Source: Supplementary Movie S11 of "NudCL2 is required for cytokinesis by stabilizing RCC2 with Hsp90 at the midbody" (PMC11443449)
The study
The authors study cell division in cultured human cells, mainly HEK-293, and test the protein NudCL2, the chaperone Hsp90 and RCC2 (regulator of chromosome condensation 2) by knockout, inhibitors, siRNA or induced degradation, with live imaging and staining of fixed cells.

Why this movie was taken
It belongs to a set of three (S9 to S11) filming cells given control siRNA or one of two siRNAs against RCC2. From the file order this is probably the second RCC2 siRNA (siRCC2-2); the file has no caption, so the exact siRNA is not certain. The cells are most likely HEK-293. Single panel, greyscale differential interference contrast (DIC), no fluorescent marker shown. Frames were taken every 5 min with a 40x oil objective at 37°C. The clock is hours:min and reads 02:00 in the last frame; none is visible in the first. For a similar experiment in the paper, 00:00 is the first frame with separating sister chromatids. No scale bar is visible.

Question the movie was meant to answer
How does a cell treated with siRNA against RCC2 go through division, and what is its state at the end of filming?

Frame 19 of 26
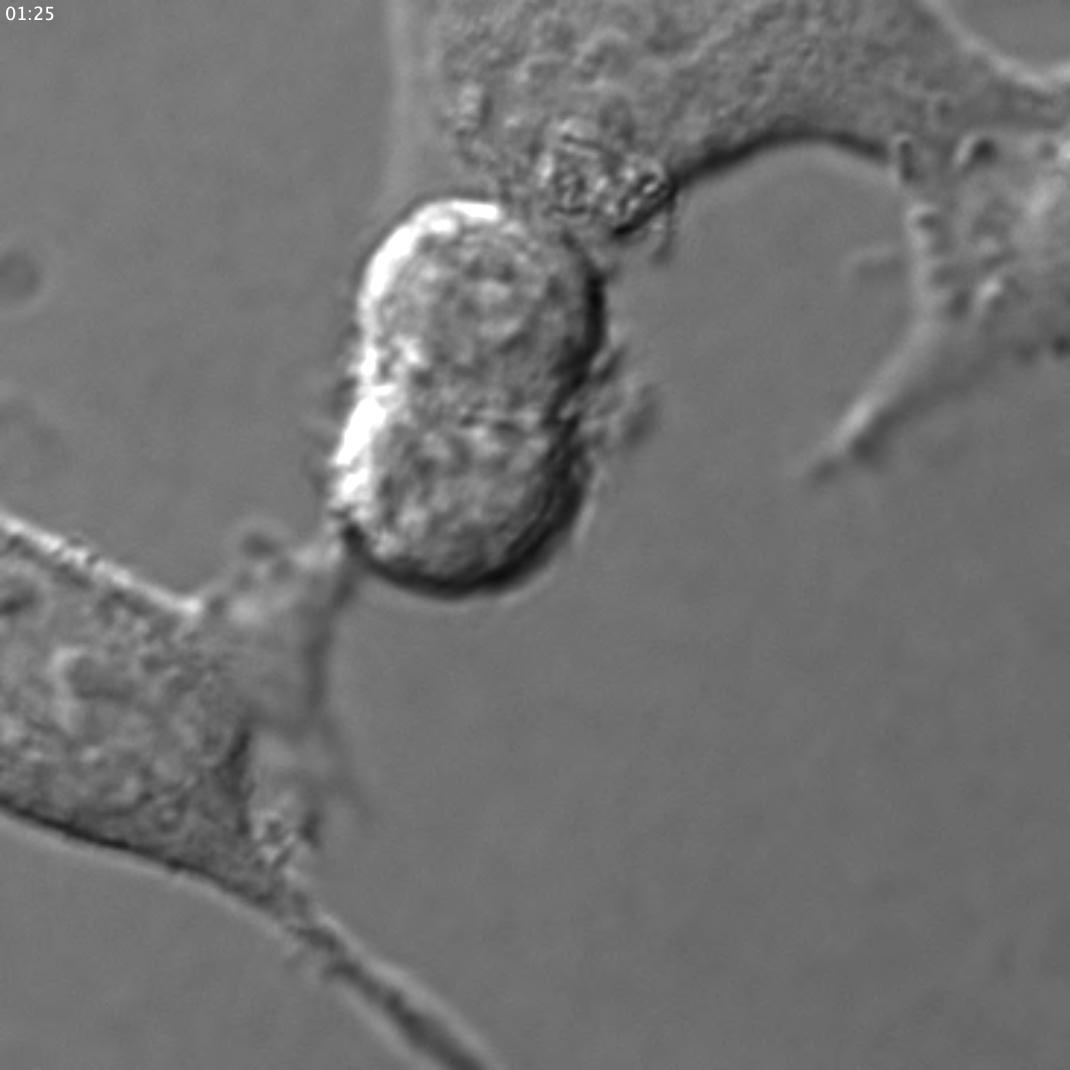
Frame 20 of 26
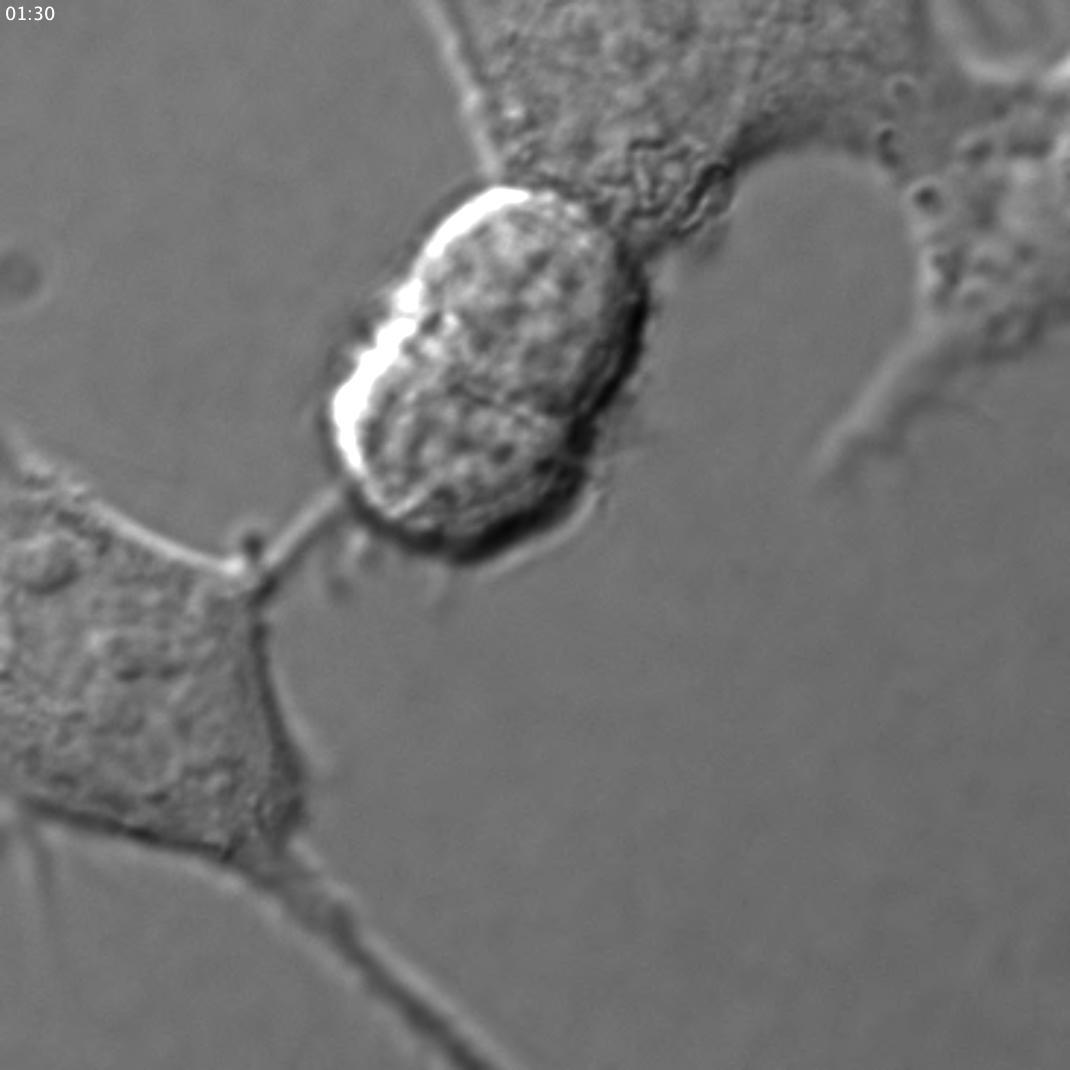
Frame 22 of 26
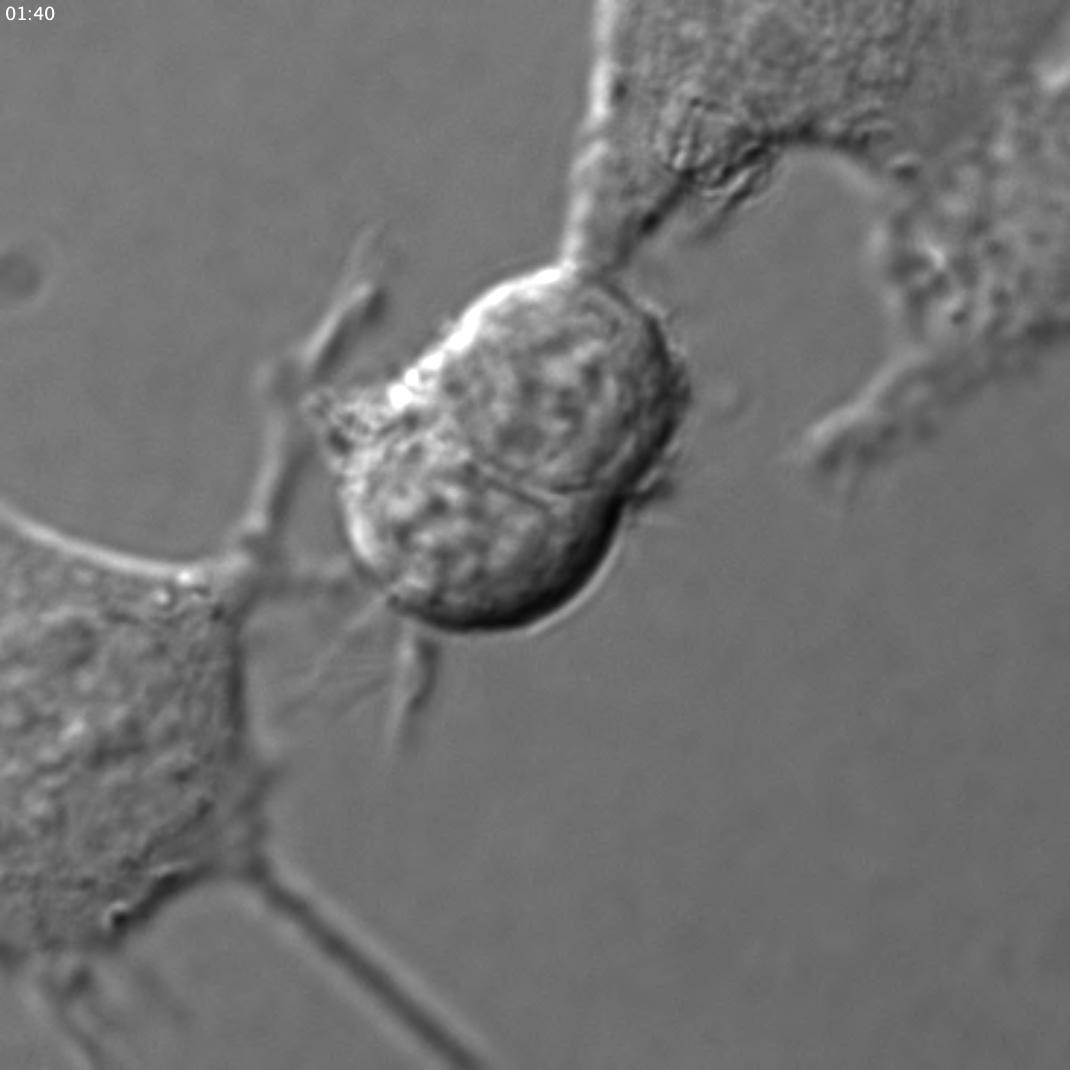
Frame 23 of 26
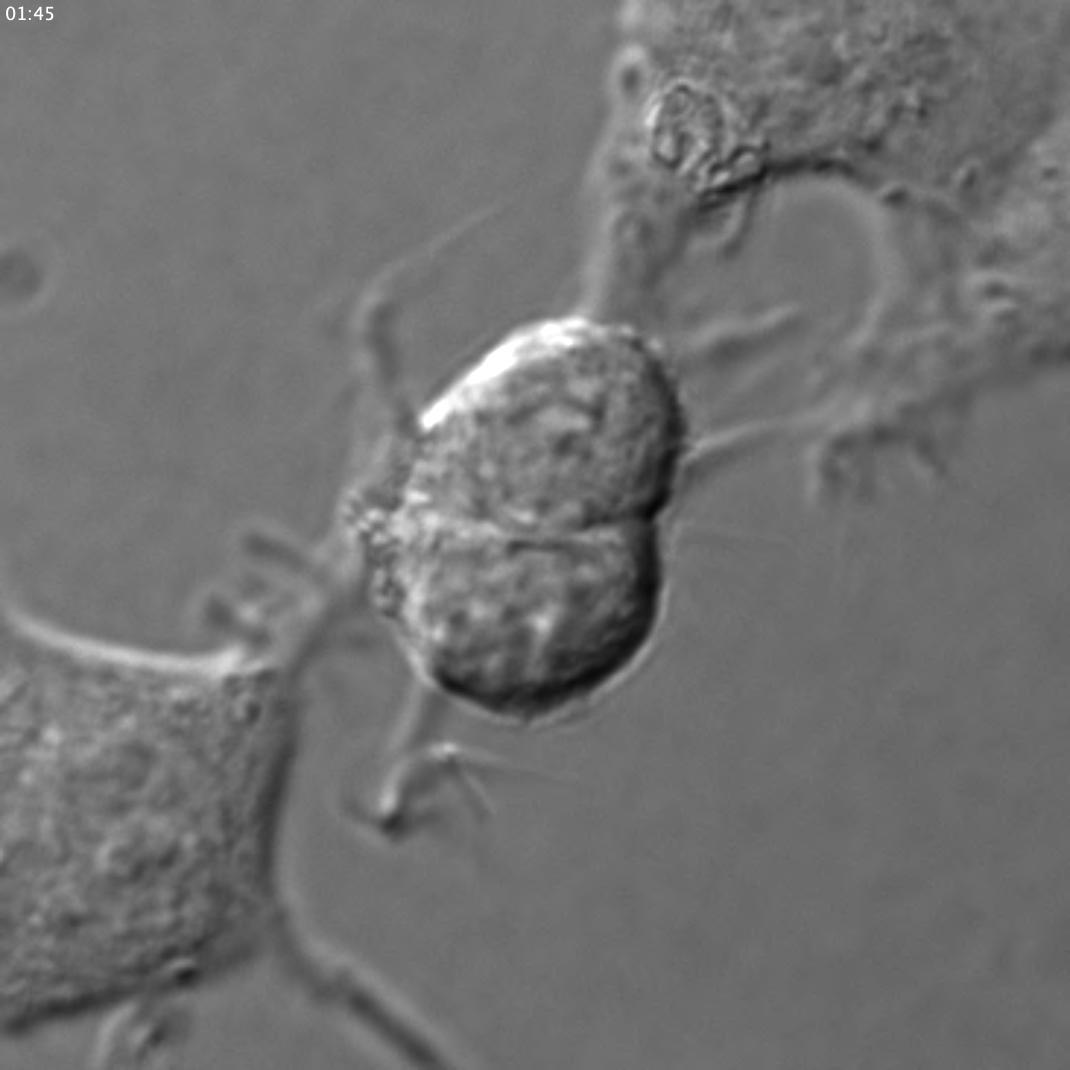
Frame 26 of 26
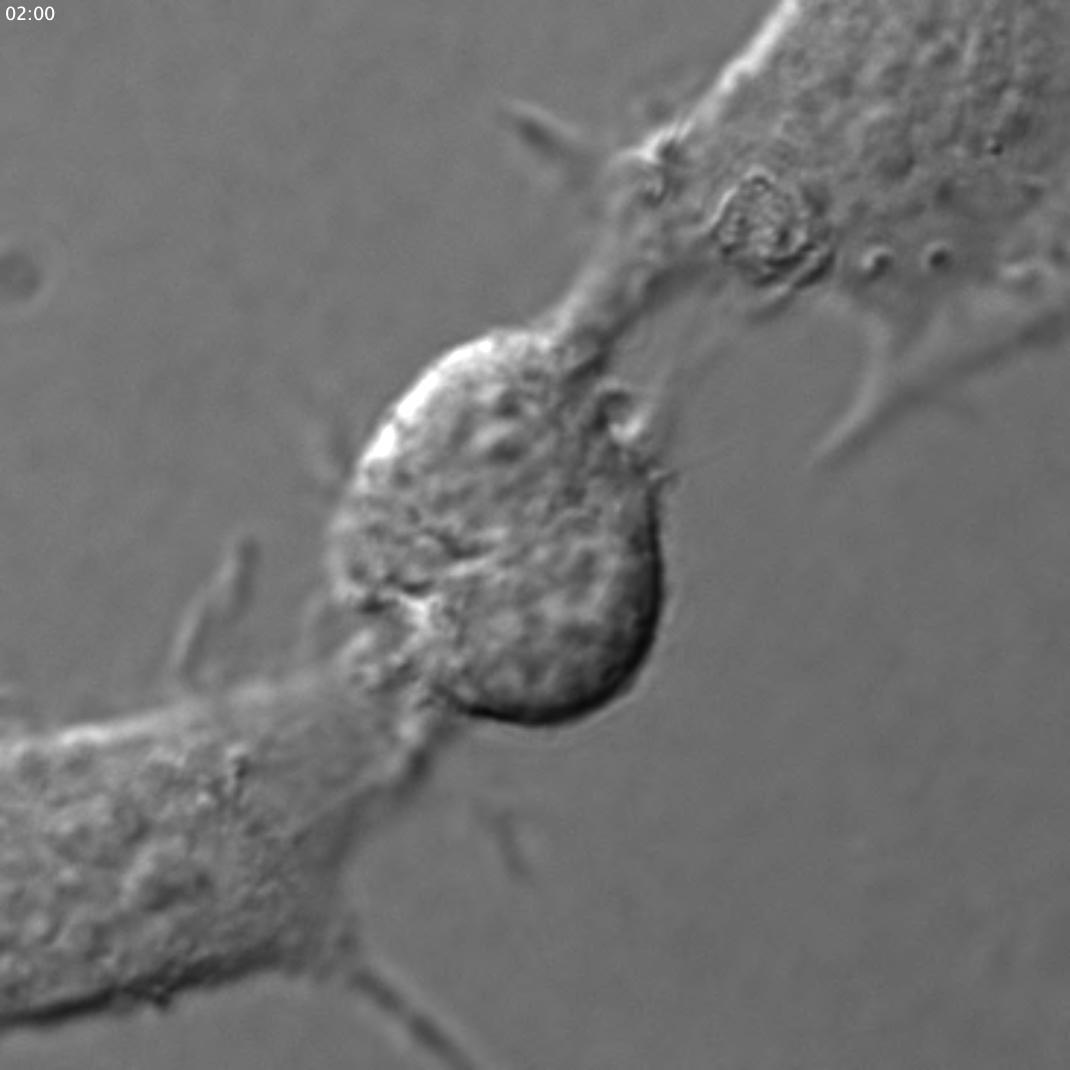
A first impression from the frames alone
A nearly complete boundary between the daughters disappears within 15 minutes, about 90 minutes after the furrow closed. Frames: a line crosses almost the whole pair at 01:45, breaks up at 01:50 to 01:55, and by 02:00 leaves only a short crease in one domed body. Established: cytokinesis can fail late when an uncut bridge regresses. Inference: furrow closure worked and holding the daughters apart failed. This would place any RCC2 effect at bridge stability rather than ring constriction. Tilt or overlap of two intact cells remains a real alternative, because filming stops just as the boundary goes.

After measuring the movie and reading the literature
Line between two new cells fades late
In one cell that had apparently pinched into two, part of the visible line between the daughters faded over about 15 minutes, nearly two hours into division, which fits the failed division the authors already describe but does not prove that the two cells rejoined.

What is missing comes first: nothing in this movie marks membrane, DNA or cytoplasm, and filming stops at 02:00. Whether the two halves became one cell was not tested and cannot be tested here. All that follows on the seam is one cell pair.

After RCC2 siRNA the cell divides into two round daughters by 15-20 min. They stay in contact, and at 01:40-01:45 a thin line crosses most of the waist. The first reader says it has gone by 02:00 except for a crease. That is partly true. Against parallel positions in the same cells, the full-width line scores 1.91 and 1.86 (highest controls 1.25 and 1.35), then 1.26, 1.22 and 1.10 (1.32, 1.15, 1.17). The right half is above controls at 01:50, below at 01:55 and level at 02:00. The left half remains above controls throughout. The line fades and breaks; it does not vanish. Steady texture and a favourable DIC direction argue against simple defocus or orientation.

Several measurements warn against reading this as fusion. The score dipped to control level at 01:30-01:35 and recovered. In a NudCL2 movie it fails at two of seven frames, including one between frames where it succeeds. The change in outline is one-sided and weak. In the control-siRNA movie, borders between separate neighbours are often invisible by DIC. Two intact daughters compacting or tilting would look much like this.

Context still favours regression. The control pair moves apart (1 of 1). Two of four other depletion movies end as one outline by eye; one has an intermittent seam and one is unclear. None was timed. The authors score failure in roughly 45-50% of RCC2-siRNA cells against about 10% of controls. I put regression at 60% and intact, compacted daughters at 30%.

The biology is already in the source paper: it cites this movie, shows this cell in Fig. 6B, states full ingression followed by regression, and models RCC2 at the midbody. Fig. 6B skips 00:55 to 01:55, so only the timing in one cell is left over. The nearest independent result is human hepatocytes regressing half an hour to 2.5 h after furrowing when the membrane loses its midbody anchor. That RCC2 matters for holding the daughters apart rather than for ring closure is the authors' model, and this movie does not test it.

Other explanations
1) Two intact daughters compacting, with the contact plane tilting or one riding over the other: about 30%. For: the contact lengthens while the pair becomes one dome; the seam goes from straight (f23) to oblique (f25) to a crease (f26); in S2 the line scores 1.12 (highest control 0.90) at f28, 0.92 (1.47) at f29 and 1.75 (1.49) at f30, though the f30 line may be a nuclear edge; control borders are often invisible. Against: the separate end state of the control and the paper's scoring, neither of which tests this cell.
2) Focus, DIC orientation or display artefact: about 5%. For: the f20-21 dip. Against: texture is steady and the seam is better aligned with the shear in f24-26 than in f22 (0.49).
3) Furrow never fully closed, so the seam was a deep cleft: about 5% as a separate case, and not excluded within the main reading, because DIC does not resolve a thin bridge and the daughters are in contact throughout.

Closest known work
Nearest: PMC11443449 (opened, source): same cell and same conclusion. Left over: only the interval in which the line fades, n = 1 cell.
PMC11090133 (opened): human hepatocyte organoids complete ingression and regress half an hour to 2.5 h after furrowing onset (n = 11 events), with loss of membrane anchoring to the midbody. Same kind of event and time range; differs in cell type, cause (physiological endomitosis) and markers.
PMC12886786 (opened): its introduction says septins anchor the ingressed furrow and prevent regression after contraction. Same principle, different protein.
PMC4510650 (opened): TD-60/RCC2 knockdown in early mitosis; no furrow regression in the passages read.
PMC13282566 (opened): citron kinase phosphorylation, midbody stability and multinucleation.
PMC4821246 (opened, but my search words gave no match; abstract only): Aurora B and citron kinase in midbody architecture.

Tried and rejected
Whole-cell segmentation by local contrast merged the pair with neighbours; areas and solidity not used. Minimum-cost ridge path failed its positive control: seam/control near 1 in f22-23. Notch depth: one-sided in f22-23, failed in f26, so no longer used as support. Second line score on S2: above the highest control in f25-28 (1.12-1.52 against 0.85-0.98) and f30 (1.75/1.49), but not in f23 (1.00/1.22) or f29 (0.92/1.47), so it also misses contacts. Visibility of real borders in control S9 was judged by eye, not scored.

